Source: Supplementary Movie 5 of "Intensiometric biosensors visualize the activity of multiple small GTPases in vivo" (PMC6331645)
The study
The authors build single-colour sensors for Ras and Rho small GTPases from two dim fluorescent protein halves that become bright when they pair. They test them in cell lines, cultured neurons, brain slices and mice, in some experiments together with light-controlled signalling proteins.

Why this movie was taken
It tests the red HRas sensor together with a blue-light switch. Cultured rat hippocampal neurons (12 days in vitro) express R-HRas, meant to brighten when active HRas binds the Ras-binding domain of Raf1, and OptoTrkB, a TrkB receptor activated by blue light. Blue light was delivered locally to three dendrites, one after another, at places marked by white arrows. The single panel shows R-HRas intensity in false colour; no colour key is visible in the first and last frames, but purple to red probably runs from low to high. Live confocal imaging, one image every 5 s for 17 min 40 s; the clock is in min:s. No scale bar is visible in those frames. The exact times of the light pulses are not given.

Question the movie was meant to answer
Does the HRas sensor signal change when dendrites are lit with blue light and, if so, where, when and for how long?

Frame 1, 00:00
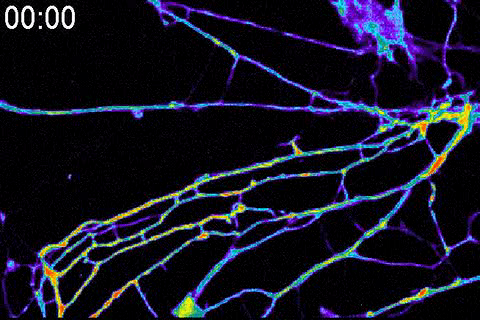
Cultured hippocampal neurons extend a web of branching, crossing neurites, fed by a few thicker trunks, and the light will test whether one stretch of dendrite can switch on Ras by itself. HRas is a lipid-anchored membrane switch: exchange factors load it with GTP, and GTPase-activating proteins return it to the GDP-bound, inactive state. Normally BDNF activates TrkB, whose phosphorylated tail recruits adaptors and the exchange factor SOS, and active Ras then binds Raf to drive ERK signalling. Here OptoTrkB replaces BDNF with blue light, and R-HRas reports the Ras–Raf step: when active HRas binds the Raf1 domain, the two dim halves pair and brighten. How far the signal spreads will depend on diffusion of receptor and Ras against the speed of inactivation.

The network appears to be at baseline, as no arrow marks a stimulated site. R-HRas already glows along all the neurites, strongest in thick segments, branch points and small swellings, and weak in the thinnest processes and in a broad, ragged cell region. These differences probably reflect mostly sensor amount and neurite thickness, plus some resting Ras activity and unpaired-sensor background, so only change within the same dendrite over time will be informative.

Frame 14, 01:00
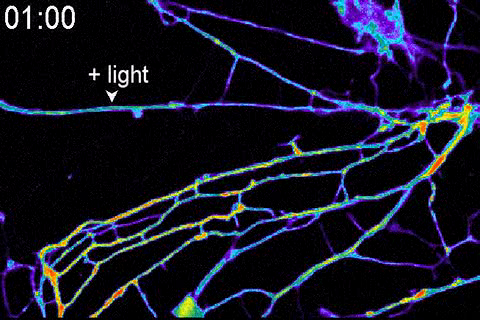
HRas signalling stays at a steady resting level throughout this minute, and light has only now been aimed at the first dendrite. R-HRas brightness holds almost constant along the neurites, including the target, which suggests that GTP loading and hydrolysis are roughly balanced. It also suggests that imaging alone is neither bleaching the sensor strongly nor visibly triggering OptoTrkB.

The arrow marks a long dendrite stretch, set apart from the bundled neurites and next to a small bulb-like side protrusion, so any spread should be readable along its length. The shaft shows no clear rise yet. That fits a pulse just starting, because several steps must come first: in published OptoTrkB designs, light clusters the receptors through a cryptochrome domain within seconds, then their kinases cross-phosphorylate, and recruited Grb2–SOS loads HRas with GTP. The unlit neurites serve as controls in the same field: a Ras response should begin at the arrow and leave them unchanged.

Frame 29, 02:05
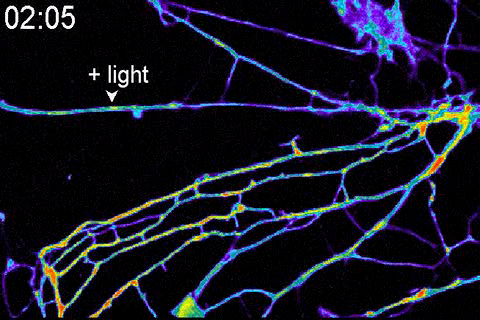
The lit dendrite is starting to activate HRas, after a lag of a little under a minute from the arrow's appearance. R-HRas holds at its resting level until about 01:45, then rises in the shaft under the arrow and toward the bulb-like protrusion. By 02:05 this local gain is small but well beyond frame-to-frame flicker and still growing, so it is probably the first Ras–Raf pairing. The lag would reflect the time needed for receptor clustering, SOS recruitment and GTP loading to outpace GTP hydrolysis, plus any slow brightening of the paired halves.

The unlit trunks and the broad cell region keep nearly the same brightness, which argues against network-wide Ras activation. Small bright spots do shift or appear in some unlit neurites, and a thin process changes shape among the lower branches. These are probably moving cargo or local swellings and ordinary neurite motility, so a single bright patch is weak evidence; what marks the lit shaft is a rise that is sustained from one image to the next.

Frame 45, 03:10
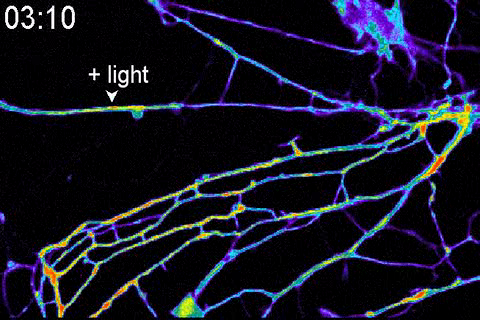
The lit dendrite is now building up active HRas locally. R-HRas brightens steadily in the shaft beneath the arrow: scattered patches merge into a continuous bright stretch reaching the bulb-like protrusion, and the shaft's position on the false-colour scale is about double its resting level. OptoTrkB is probably driving GTP loading there faster than GTPase-activating proteins can reverse it, so Ras–Raf pairs accumulate.

The rise is steepest under the arrow and only just beginning in the shaft on either side and in the bulb, as expected if activation starts in the light spot. The thin continuation of the same dendrite toward the neurite bundle stays dim, and the unlit trunks and broad cell region show no matching rise. One bright swelling on an unlit trunk fades and elongates, more like redistributing material than signalling. Local sensor build-up or a slight focus change could also brighten the lit shaft, though it does not visibly thicken.

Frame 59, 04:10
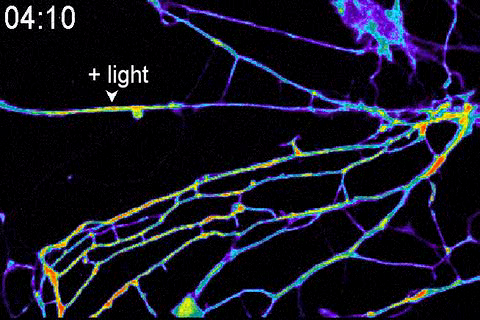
The lit dendrite keeps loading HRas and now extends the response beyond the arrow. R-HRas at the arrow still rises but more slowly than before 03:10, so GTP loading and hydrolysis may be approaching a new balance there. The bulb-like protrusion, still fairly dim at 03:10, brightens over the minute toward the level of the shaft, the shaft toward the bundle also brightens, and so does the dendrite on the other side of the arrow, away from the bundle. This later rise on both sides fits active HRas or OptoTrkB moving along the membrane; in dendrites stimulated at single spines, Ras activity likewise spreads into the shaft and neighbouring spines (PMC6123351). Flanking membrane may instead have received weaker light and responded more slowly; the edge of the light spot is unknown.

The thin continuation toward the bundle remains dim, and the unlit trunks, bundle and broad cell region show no matching sustained rise. That strengthens the case for local activation over a field-wide focus or brightness change. HRas signalling has now persisted for over two minutes, perhaps helped by the sensor's Raf1 domain shielding Ras-GTP from GTPase-activating proteins.

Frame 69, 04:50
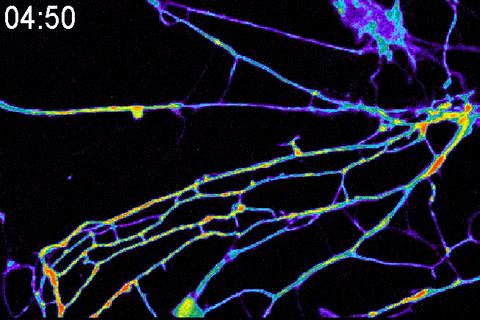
The lit dendrite holds HRas active and still gains slightly and, near the bundle-side end of the responding stretch, pushes out a thin filopodium-like process. R-HRas in the shaft and bulb-like protrusion creeps above its 04:10 level, and the rise continues to reach farther along the dendrite away from the bundle. The arrow disappears by 04:50 with no decline in signal. If that marks the end of illumination, persistence is expected at first: in other work, small cryptochrome aggregates fall apart within about ten minutes in the dark and large ones can last much longer (PMC5601944), and Ras–Raf pairs must also separate.

The new process begins as a dim nub on the far side of the bulb, toward the bundle, and becomes a fine thread by about 04:30 that persists. Ras can promote actin-driven protrusion through PI3K and Rac, so this could be a downstream response, but spontaneous filopodia are common and a thread could drift into focus. The thin continuation toward the bundle and the unlit trunks still show no sustained rise.

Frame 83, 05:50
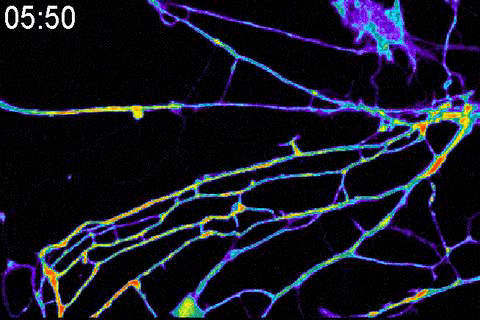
The first dendrite keeps HRas active for at least a minute after its arrow disappeared, and the response is still spreading. R-HRas in the shaft under the former arrow climbs until about 05:20 and then levels off, while the bulb-like protrusion and the dendrite farther out, away from the bundle, go on brightening. The delay grows with distance from the arrow, which fits active HRas or OptoTrkB travelling along the dendrite; slower responses to weaker stray light remain possible. Toward the bundle the signal still stops where the dendrite thins, so little membrane, a diffusion limit or fast inactivation may hold it there. If the light did end with the arrow, TrkB clusters may still be recruiting SOS, or Ras–Raf pairs may be separating slowly.

The filopodium-like thread beyond the bulb becomes fainter but stays traceable, so it has not clearly retracted; a small focus change could account for the dimming. Unlit neurites remodel too: a fine link appears between two neighbouring processes near the bundle, and a thin side branch lower down shortens to a thicker stub. Such motility therefore needs no local light, and these neurites show no matching sustained R-HRas rise.

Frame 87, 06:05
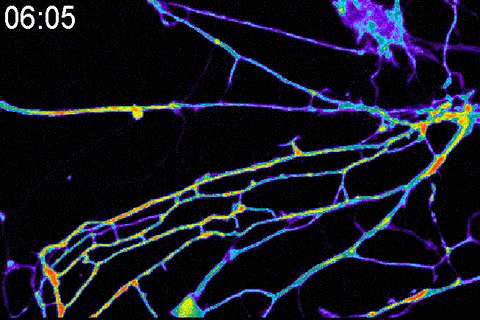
The first dendrite still holds HRas active, now more than a minute after its arrow disappeared. R-HRas stays high under the former arrow and in the bulb-like protrusion and low in the thin continuation toward the bundle, with no measurable switch-off. The outer dendrite, away from the bundle, is brighter than at 05:50. No second arrow has appeared, and most unlit neurites show no clear rise.

Several changes fall in one step between 05:50 and 05:55. The outer dendrite and an unlit long neurite both step up slightly; a thin branch bridging the neighbouring upper neurite and the first dendrite loses its visible contact and ends short; and the fine link near the bundle breaks to a stub. Neurites rarely all move within 5 s, so the recording was probably paused here, or the focus shifted; the true elapsed time may therefore be longer than the clock shows, and part of the outer rise may be optical. The faint thread below the first dendrite persists through the step. The changes away from the lit stretch again show that local Ras signalling is not needed for remodelling.

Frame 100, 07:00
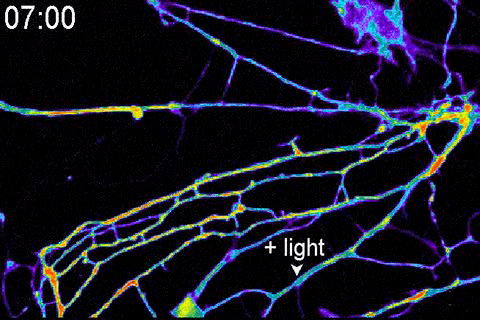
The first dendrite keeps HRas active for more than two minutes after its arrow disappeared, while light is now aimed at a second dendrite. R-HRas at the first arrow site and in the bulb-like protrusion stays close to its 06:05 level. The flanks, both away from the bundle and just short of the thin continuation, still brighten a little, and the continuation itself remains dim. Switch-off is therefore slow, through lingering TrkB clusters, slow Ras–Raf separation, or both.

The new arrow marks a thick dendrite between two branch points. This dendrite stayed level or dimmed slightly throughout the first stimulation, so it acts as its own control. It shows no rise yet, as expected if the arrow marks the start of a pulse: the first dendrite took a little under a minute to begin and about two minutes to respond strongly.

The thin branch from the upper neurite again reaches the first dendrite, so its short end at 06:05 was temporary. Faint threads nearby also become clearer, which fits local motility or a small focus shift better than Ras-driven growth.

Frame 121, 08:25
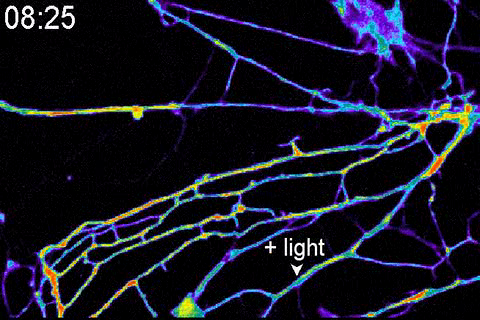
The second dendrite has begun to activate HRas 85 s after its arrow appeared. R-HRas rises from about 08:00 in the shaft around the arrow and, by 08:25, has clearly left its resting level there, although the patches do not yet form a continuous bright stretch. The lag of about a minute resembles that of the first dendrite, so the same steps, receptor clustering and SOS recruitment before detectable Ras–Raf pairing, probably set the pace.

The first dendrite remains well above its starting level more than three and a half minutes after its arrow vanished, with its shaft and bulb at almost the 07:00 level. There is thus no sign of switch-off yet. Unlit trunks and the bundle show no sustained rise. The faint thread below the first dendrite becomes traceable farther, probably through continued motility or a small focus shift.

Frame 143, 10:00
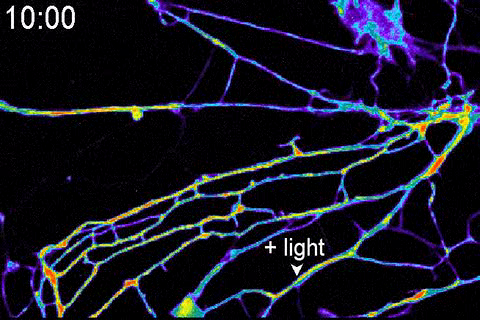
The second dendrite now activates HRas in a strong, spreading stretch, reproducing the first dendrite's response. R-HRas has risen steadily since about 08:00, and by 10:00 the patches seen at 08:25 have merged into a bright stretch from the arrow to the nearby branch point. The branch point on the other side and the curved neurite just beyond it now gain most of all. As at the first site, regions farther from the arrow join later, which fits active HRas or receptor moving outward, or weaker stray light.

The side branch leaving the nearer branch point brightens slightly at its base, while its far end, the more distant parent trunk and the broad cell region show no matching rise. The response is therefore local rather than field-wide, but not sharply confined. The first dendrite stays bright more than five minutes after its arrow vanished, without clear decline in shaft or bulb.

Beside the unlit parent trunk, a small spike becomes distinct and a faint process thins and reconnects by a fine thread. A fine twig also becomes visible on the curved neurite beyond the far branch point. Because remodelling occurs well away from the arrow too, it cannot be attributed to local Ras.

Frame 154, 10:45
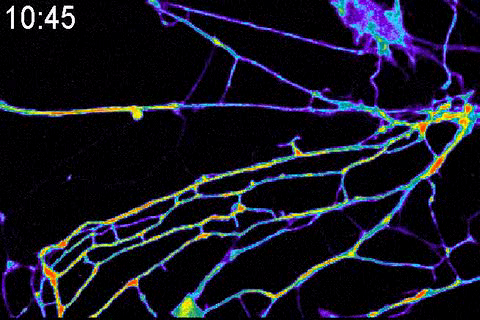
The second dendrite goes on building up active HRas, and its response is still growing as the arrow disappears at 10:45. R-HRas rises modestly in the shaft between the arrow site and the nearby branch point, where the bright patches join into a more continuous, hotter core. It rises more in the curved neurite beyond the far branch point and begins to rise in the neurite past it. OptoTrkB-driven GTP loading probably still exceeds hydrolysis there, or active HRas is still arriving from the lit stretch.

The side branch is slightly brighter near its base but remains far below the lit shaft. The parent trunk, away from the branch point, and the broad cell region stay essentially unchanged, so a field-wide brightness change cannot explain the gain. The first dendrite stays bright about six minutes after its arrow vanished, showing how slowly the sensor signal switches off.

Beside the parent trunk, the short spike becomes a fainter, longer thread, while the fine link to the neighbouring process fades away. These probably reflect ordinary filopodial turnover or slight focus drift, since Ras does not visibly rise there.

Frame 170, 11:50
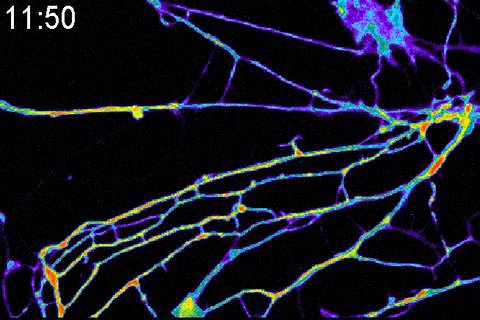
The second dendrite keeps HRas active for at least a minute after its arrow disappeared and, like the first, continues to brighten without it. R-HRas rises a little further between the two branch points and more in the curved neurite beyond the far one, which becomes as bright as the lit shaft. The base of the adjoining side branch stays modestly raised while its far end stays dim, so the spread weakens with distance. The first dendrite remains well above its starting level about seven minutes after its arrow vanished; its shaft hardly changes, but the flank near the bundle has begun to fade, perhaps as GTPase-activating proteins start to outpace Ras loading there. No third arrow has appeared.

At 11:50 many fine processes change abruptly in one step, as at 05:55, which again suggests a pause in the recording. Beside the unlit parent trunk, a faint process develops a small veil-like widening from about 11:05 that carries fine threads by 11:50. This resembles local actin-driven protrusion, without strong R-HRas brightening there. Elsewhere, a link between two lower neurites breaks to a stub, and a small side protrusion emerges on an unlit neurite, further evidence that remodelling does not require local light.

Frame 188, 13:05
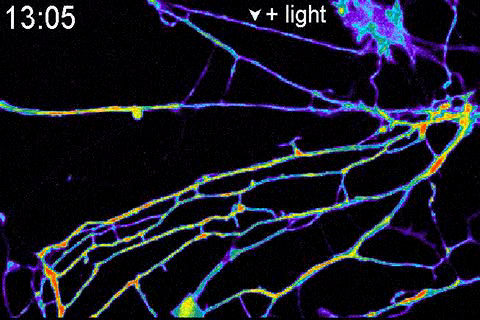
The first two dendrites keep HRas active while light is now aimed at a third, marked from 12:55. More than two minutes after the second arrow disappeared, R-HRas still edges up at the second site, both between the branch points and in the curved neurite beyond the far one. The first dendrite, over eight minutes after its arrow, now loses a little signal in its flanks, most clearly on the side near the bundle, so GTPase-activating proteins may be starting to win there.

The third target is a thin neurite running to the broad cell region. It has stayed dim through both earlier stimulations, so neither spread to it. It shows no rise yet, as expected after only 10 s, since the other sites needed about a minute to begin. Its low baseline probably reflects its small membrane area and sensor content. The broad cell region has brightened slightly since 11:00, before this light, so that drift cannot be counted as a response to it.

Unlit structures keep remodelling: the veil-bearing process beside the parent trunk loses its visible far connection, and a side protrusion on a lower neurite rises, then bends into a loop. A tiny nub also appears on the curved, responding neurite beyond the second site's far branch point.

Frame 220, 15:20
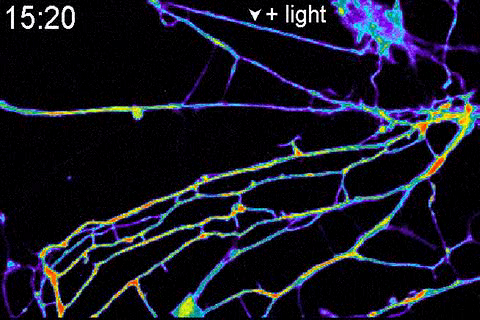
The third dendrite is activating HRas. R-HRas in this thin neurite begins to rise close to the arrow at about 13:50, roughly a minute after the light, and the rise then travels both ways, reaching stretches on either side by about 14:40. By 15:20 the lit neurite stands more than half again above its resting level on the false-colour scale. The lag and the outward spread repeat the first two sites; the low absolute level probably reflects how little receptor and sensor so thin a process holds. The neighbouring upper neurite shows no rise. The broad cell region brightens only slowly, as it had before this light.

The second dendrite stays bright between its branch points, whereas the first now clearly fades, in its shaft as well as its flanks. Most unlit neurites keep their brightness over the same minutes, so slow Ras inactivation explains this better than bleaching.

Beside the unlit parent trunk, the ragged veil collapses by about 14:10 into a smooth, tapered process that reaches back toward its neighbour, while the loop on a lower neurite shrinks to a nub. On the responding neurite beyond the second site's far branch point, the nub has become a fine spike. Actin turnover could explain all three, and only the last lies where Ras is active.

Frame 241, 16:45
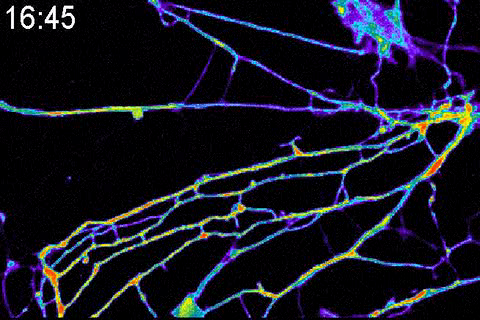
The third dendrite completes the same slow, spreading response as the other two. R-HRas continues to rise along the thin neurite on both sides of the arrow site, the flanks catching up with the centre to give an even signal, and it stays raised when the arrow disappears at 16:40. The level remains lower than at the thicker sites, probably because a thin process holds less receptor and sensor. The broad cell region also keeps brightening slightly, but that drift began before the third light and is not clearly part of the response.

The second dendrite stays active about six minutes after its arrow vanished, slightly weaker on the far side of its arrow site but not at the nearer branch point. The first fades further, most completely in the flank near the bundle, which is approaching its starting level. Most unlit neurites do not dim with it, so slow Ras inactivation is the better explanation.

Beside the unlit parent trunk, the tapered process swells into another veil by 15:50, then thins by 16:45, leaving a fine upward thread. Near the bundle, a small side protrusion grows from about 16:05 and appears to bridge to its neighbour. Such cycles probably reflect actin turnover, and need no local light. The spike on the responding neurite at the second site persists.

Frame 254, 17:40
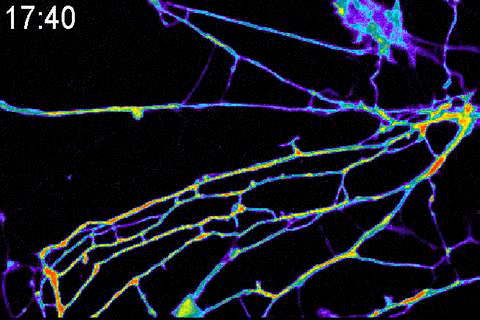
The three lit dendrites still hold HRas active as the recording ends, about a minute after the third arrow vanished, seven after the second and thirteen after the first by the clock, perhaps longer if recording paused. R-HRas in the thin third neurite stays at its raised 16:45 level, and the second stretch remains bright between its branch points. The first has lost roughly a third of its gain under the former arrow and most of it in the flank near the bundle. The main unlit neurites keep their brightness, so this looks like real, slow switch-off rather than bleaching, although a few unlit structures also dim.

Across the movie, each site began to respond about a minute after its arrow, rose for several minutes, in part after the arrow had gone, and spread along the dendrite. Slow separation of the paired sensor could prolong the signal beyond Ras activity itself.

Beside the unlit parent trunk, the former veil's upward thread fades and the process becomes smoother. A stubby side protrusion grows again on a lower unlit neurite. On the responding neurite beyond the second site's far branch point, the spike thickens into a clear stub. The last could be a Ras-driven protrusion, but the unlit one shows that such growth also occurs without light.

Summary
In these hippocampal neurons, OptoTrkB puts blue light in the place of BDNF. Clustered receptors probably recruit SOS, which loads HRas with GTP. R-HRas brightens as HRas binds the Raf1 domain, while GTPase-activating proteins oppose this.

The network begins at a steady resting level. The first dendrite is marked from 01:00 to 04:45; it starts to respond by about 01:50, includes its bulb by 04:10, peaks only after the arrow has gone, and fades from about 12:00 to 14:00 onward. The second, marked from 07:00 to 10:40, rises from about 08:00 and goes on rising until about 13:00. The third, marked from 12:55 to 16:35, rises from about 13:50 and stays raised to 17:40. At each site the rise starts near the arrow and reaches neighbouring stretches one to several minutes later.

Most unlit neurites keep their brightness while fine processes remodel throughout. Activation is therefore slow, local in origin and gradually spreading. Abrupt steps at 05:55 and 11:50 divide the movie into three runs of 71 images, each with light about 65 s in, so these are probably separate recordings joined together, and true delays across the joins may exceed the clock.

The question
Largely answered. R-HRas rises at all three lit dendrites, one after another, each beginning about a minute after its arrow. The clearest evidence is 00:00 against 04:10 for the first, 07:00 against 11:50 for the second and 13:05 against 16:45 for the third, whose neighbouring neurite does not change. The signal outlasts the light by many minutes but is reversible: by 17:40 the first site has lost about a third of its gain under the arrow and most of it in the flank near the bundle, while the main unlit neurites have not dimmed. In a HeLa cell from the same study, the related KRas sensor falls most of the way back within ten minutes of EGFR inhibition. Slow sensor separation alone is therefore an unlikely cause of the longer persistence here, and lasting TrkB–Ras activity is more likely. Full duration is unknown, since no site returns completely to baseline. The broad cell region brightens slowly from about 11:00, before the third light, and cannot be counted as a response. Pulse times are not given, and without light-only or OptoTrkB-free controls the movie cannot prove that TrkB signalling caused the rise.

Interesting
1. The first response spreads away from the bundle, the delay growing with distance (03:10–08:00), but stops where the dendrite thins toward the bundle. The second likewise reaches a curved neurite beyond its far branch point, and weakly the base of a side branch. Ras activity also spreads from single spines (PMC6123351), and light-activated receptors of this type can be internalised and carried toward the soma (PMC10320947). The pattern is clear; whether Ras, receptor or stray light travels is not. Mapping the light spot, tracking OptoTrkB and HRas, and reducing GTPase-activating proteins would separate these.

2. A nub appears at about 13:00 on the curved neurite where the second response is strong, becomes a spike by 14:10 and a stub by 17:40. OptoTrkB has been reported to promote local filopodia (PMC10320947), so a Ras-linked protrusion is possible. Confidence is low, because an unlit neurite sprouts a similar stub. Many lit and unlit segments should be scored, with and without PI3K, Rac or Cdc42 inhibition.

3. A process beside the second dendrite's parent trunk forms a veil by 11:50, collapses by about 14:10 and widens again by 15:50, without strong R-HRas brightening. This could be recurrent actin-driven protrusion. I am moderately sure of the cycle, though focus drift contributes. Z-stacks with an actin marker and a Rac sensor would test it.

